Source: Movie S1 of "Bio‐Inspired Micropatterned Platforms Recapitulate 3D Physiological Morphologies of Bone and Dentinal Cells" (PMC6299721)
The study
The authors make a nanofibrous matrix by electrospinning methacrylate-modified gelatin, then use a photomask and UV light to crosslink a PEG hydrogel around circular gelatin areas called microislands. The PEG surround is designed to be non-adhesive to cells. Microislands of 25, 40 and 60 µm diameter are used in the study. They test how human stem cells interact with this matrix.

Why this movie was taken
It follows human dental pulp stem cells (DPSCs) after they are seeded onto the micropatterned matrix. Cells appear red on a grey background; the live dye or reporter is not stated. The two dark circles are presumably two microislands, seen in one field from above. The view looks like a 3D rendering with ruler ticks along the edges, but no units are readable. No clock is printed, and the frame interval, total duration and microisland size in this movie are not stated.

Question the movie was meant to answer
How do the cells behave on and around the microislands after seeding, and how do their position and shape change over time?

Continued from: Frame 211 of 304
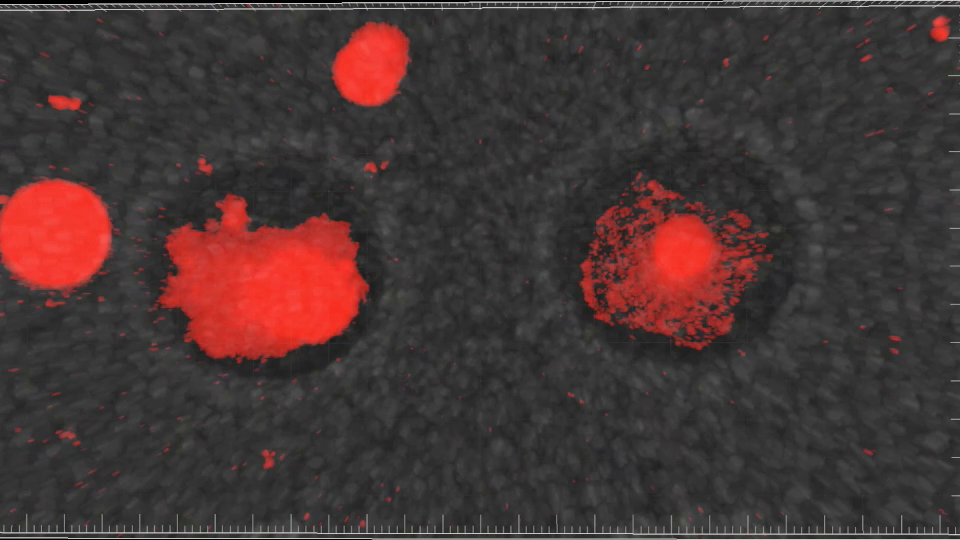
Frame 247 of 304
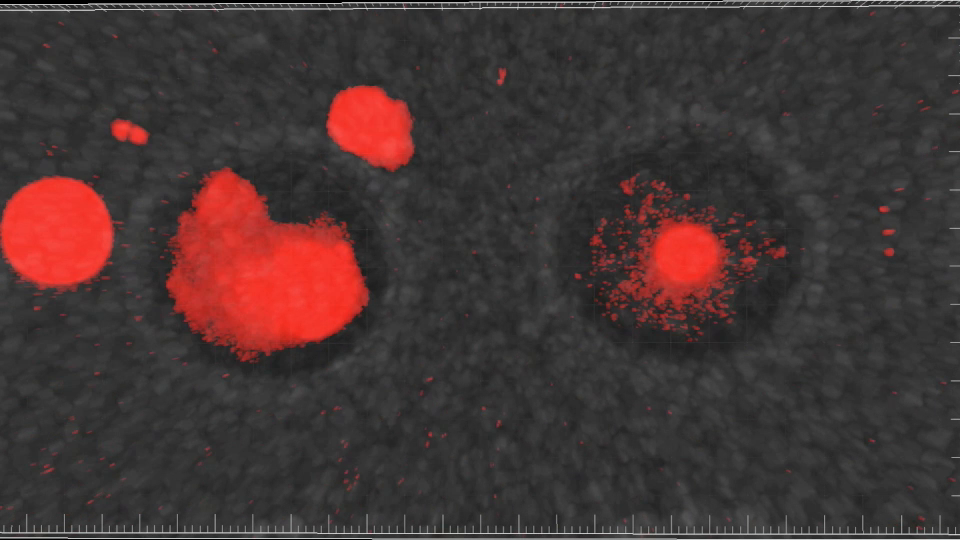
The new protrusion on the first island's cell held, so the cell is claiming gelatin it had left empty. The knob broadened at its base, and membrane filled between it and the adjacent flank. A narrow tip then reached toward the rim and was replaced by a blunt, wide lobe, while the scalloped flank smoothed into an arc following the island boundary. Probably early adhesions at the knob matured and a lamellipodium advanced around them; the deep notch beside the lobe suggests contractile tension across an unattached edge. The thick body hardly moved, so this is redistribution of spread area rather than migration.

The other island's cell keeps its dome while its skirt breaks into specks. Some remain near the former edge and background specks also dwindle, so, as before, lost signal from a thin lamella is likelier than full retraction.

On the PEG, the former pair shifted abruptly toward the first island by about its own diameter, still compact, which suits drift. The large cell stays round.

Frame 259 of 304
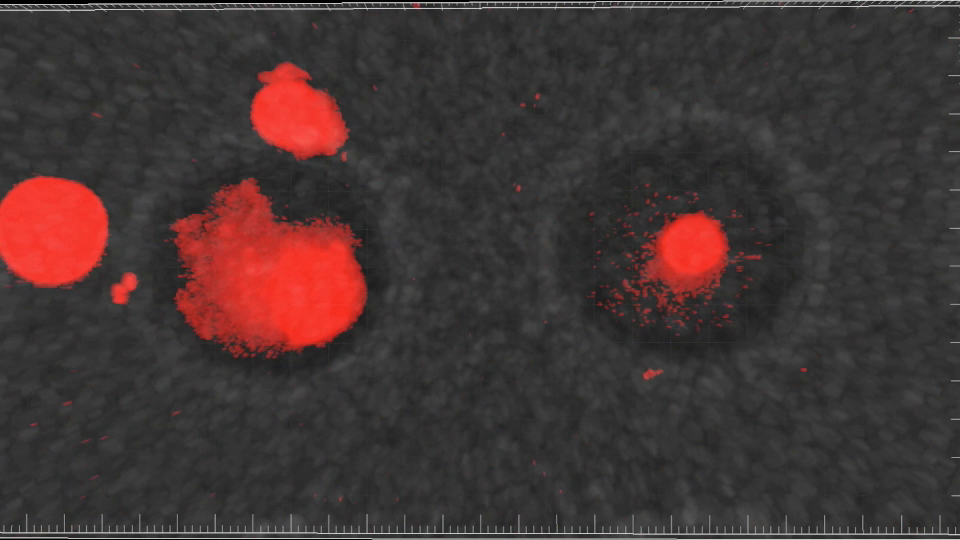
The captured cell on the first island is keeping most of the gelatin it claimed while rebuilding the margin that holds it. The blunt lobe drew back, by about a sixth of the island's radius, and broadened along the flank with ragged tips; a narrower tip then pushed out beside the notch, leaving a corner just inside the rim and a shallow concavity along the flank. Adhesions probably persist at the corners while membrane between them gives way to tension, so the smooth arc I described was temporary. The thick body stays in place and stands out from a dimmer sheet. Signal is fading across the whole field over the same steps, so neither the dimming nor the roughly 6% smaller footprint can be read as thinning or retraction alone.

The other island's cell loses more of its specks, most clearly on one side, as specks elsewhere dwindle too. Retraction is therefore uncertain; its dome shifts only slightly.

On the PEG, the former pair briefly pointed a tapered end at the first island's rim, reaching its edge, then moved on around the outside with a cap-like lobe or attached fragment, still just overlapping the rim. It neither spreads nor grips the gelatin. The large cell stays round.

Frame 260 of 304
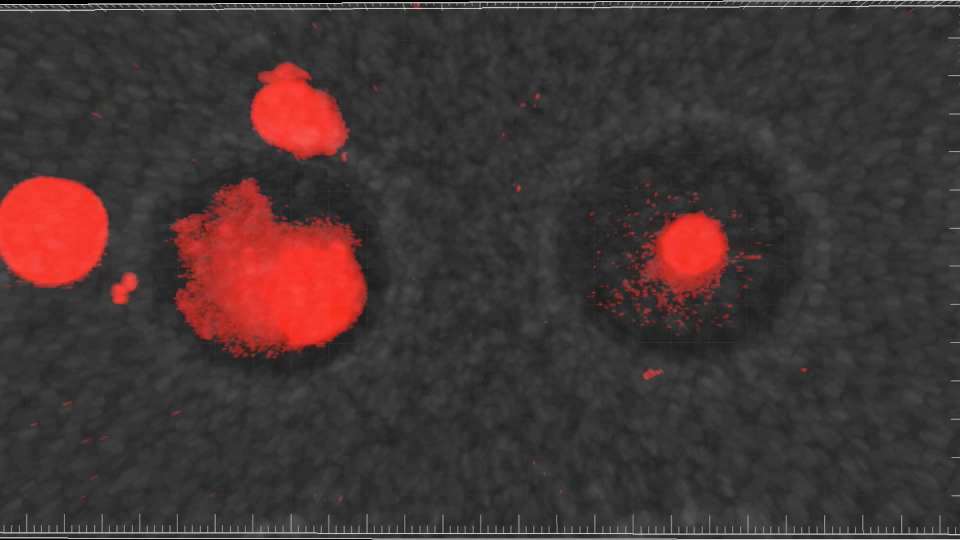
Nothing in the system advances here, because this frame holds the same recorded time point as the one before it. The captured cell on the first island keeps the same corners, notch and ragged tips, the other island's cell keeps its dome and scattered margin, and the former pair and the large round cell have not moved. Throughout the movie each recording is held for six frames, so the cells are seen only at about fifty moments and every change between them appears as a jump.

This stillness therefore says nothing about adhesion: cells that drift freely on PEG are as motionless as those gripping gelatin. It leaves open whether the captured cell's new corners will hold and whether the other cell's lamella has thinned or retracted.

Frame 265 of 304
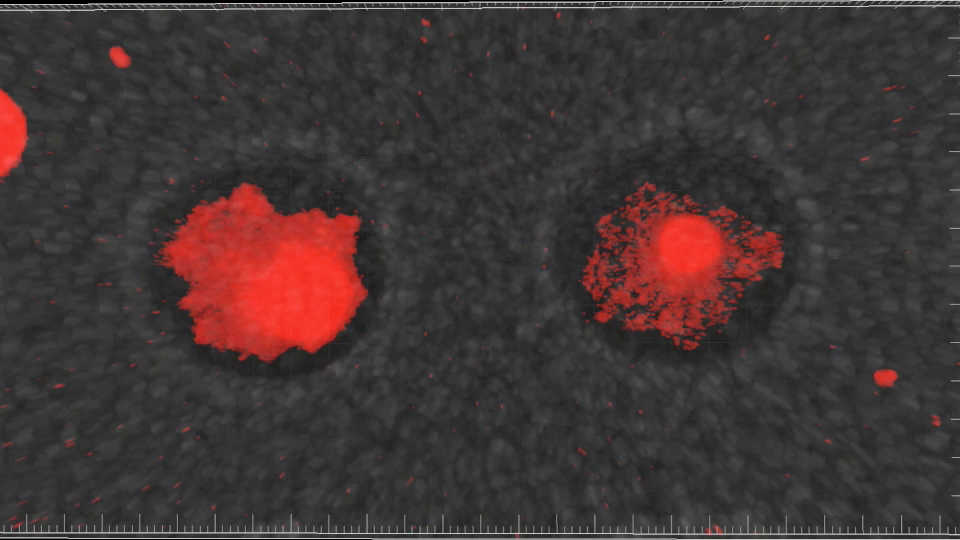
The gelatin holds both of its cells while the loosely held cells on the PEG are displaced. In one step, the former pair left the field and the large round cell moved by more than its own diameter, mostly out of view, yet both gelatin-bound cells kept their central bodies in place. The first island's cell also kept its main lobe, one flank tip reaches farther toward the rim, and the notch is shallower, probably because membrane advanced between established adhesions. Signal rose at the same time, so its larger footprint is not all new spreading.

The other island's cell again shows a broad, perforated skirt, covering nearly the same area as before it faded and with the same lobe toward the far rim that it carried then. Specks rose across the field too, so this is recovered signal rather than regrowth, and the lamella had not retracted.

At frame 145, brighter signal likewise coincided with a jump of the large cell; in the recordings between, it never moved more than about a fifth of its diameter at once. The whole view also shifted at both moments, but only by about 2% of an island's width. A pause, refocusing or fluid disturbance may therefore have acted as an unplanned adhesion test, though longer drift between recordings could look the same.

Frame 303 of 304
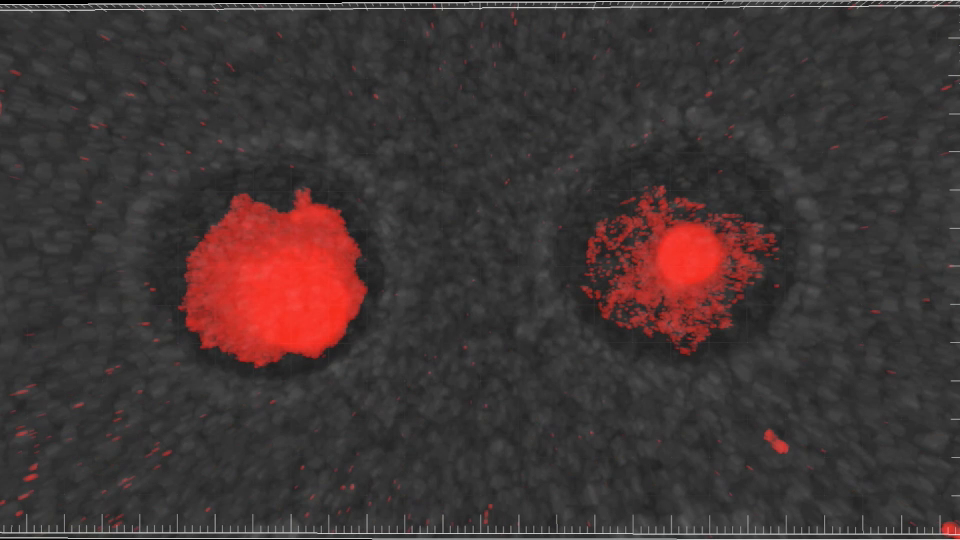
The captured cell on the first island is consolidating into a compact, nearly round sheet instead of spreading to fill its gelatin. Its sharp flank tip blunted early, yet the flank as a whole held its reach until the last few recordings. It then drew inward, leaving it about a fifth of the island's radius farther from the rim than at the start of this interval. Its lobe pushed out and shortened more than once, leaving two small knobs flanking a shallow notch, while the opposite margin advanced slightly. The footprint fell only about 6%, to a little over half the island. Probably outer adhesions on the flank let go and cortical tension smoothed the outline. The thick body stays in place and grades into the sheet much as before, so nothing here shows further flattening.

The other island's cell keeps its perforated skirt and far-rim lobe without clear net spreading, while its dome shifts slightly.

The large cell has left the field entirely, and a small body passed close outside the second island, then moved away uncaptured. Both islands thus still hold their original occupants. In this movie, gelatin supports lasting attachment with a restless margin, and the PEG supports no visible spreading, although some empty gelatin shows that the island edge limits cell shape without fully dictating it.

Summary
Integrins on dental pulp stem cells can bind gelatin, letting actin-driven protrusion flatten the cell, whereas PEG is meant to offer little to hold. With no clock, times are frame numbers; each recording is held for six frames, so the movie shows 51 moments. At frame 1 one cell was already spreading on the second island, while another straddled the first island's edge. By frame 13 the straddling cell lay almost wholly on gelatin, and a round cell at the second island's rim had left. The captured cell became teardrop-shaped (37), bipolar (49) and multipolar (73), then joined its arms into a crescent along the rim (145). Its footprint tripled, from about 18% of the island at 37 to 57% at 247, then levelled off; it ended as a compact, nearly round sheet (303). Adhesions probably formed and failed repeatedly while actomyosin tension curved unattached edges, as contractile actin arcs do on other micropatterns [PMC8391736]. The second cell kept a central dome with a thin, wide skirt covering at most about a third of its island. The skirt's apparent fading before 145 and 265 was lost signal: it returned at about its former area when signal rose across the field. Cells off the islands stayed mostly rounded and drifted; the large cell and the former pair had left by 303.

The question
The movie answers this partly. Cells on gelatin stay and spread, with restless margins but nearly stationary bodies; cells centred on PEG remain rounded and are displaced. Frames 1 and 13 show entry onto an island, 37 to 247 show spreading, 247 and 303 show reshaping, and 145 and 265 show loosely held cells displaced while gelatin-bound cells stay. The outline of each resident stops at or inside the rim, so the island limits spreading, but neither cell fills its gelatin completely. Two islands and few cells cannot establish capture frequency, and there is no unpatterned gelatin control. Nor is PEG always inert: mesenchymal stromal cells attached for days to a PEG-dimethacrylate gel without adhesive peptide [PMC6107244]. The movie does not show whether the straddling cell crawled or drifted inward, or how long these changes took.

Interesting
1. Each island ends with one apparent resident, although other cells reached an occupied island without being captured. The large cell overhung the first island's gelatin from 25 to 140 and stayed round; a small body skirted the same rim (103 to 115) and the former pair touched it (253 to 259). Residents might block access, a cell may need its underside on gelatin, or the round cells might be unhealthy. Confidence is low on the cause. Viability staining, side views and capture counts on empty versus occupied islands would separate these.

2. The two residents spread differently: one keeps a thick body merging into its sheet, the other a distinct dome with a very thin skirt (145, 303). Cell size, time since attachment or two overlapping cells on the first island could explain this. The difference is clear; its cause is uncertain. Nuclear and membrane labels with volume measurements would test it.

3. The captured cell moves its spread area around a nearly fixed body (193 to 303), claiming gelatin on one flank and later giving some back, perhaps because the boundary blocks migration while adhesions turn over. Confidence is moderate for redistribution, low for mechanism. Live paxillin and actin imaging, myosin inhibition and different island sizes would test it.

4. The large cell's two biggest late jumps (145, 265) fell exactly when signal recovered and the whole view shifted slightly. An interruption such as refocusing or handling may have stirred the medium and tested adhesion by accident. Confidence is moderate; acquisition logs or a controlled flow wash would test it.

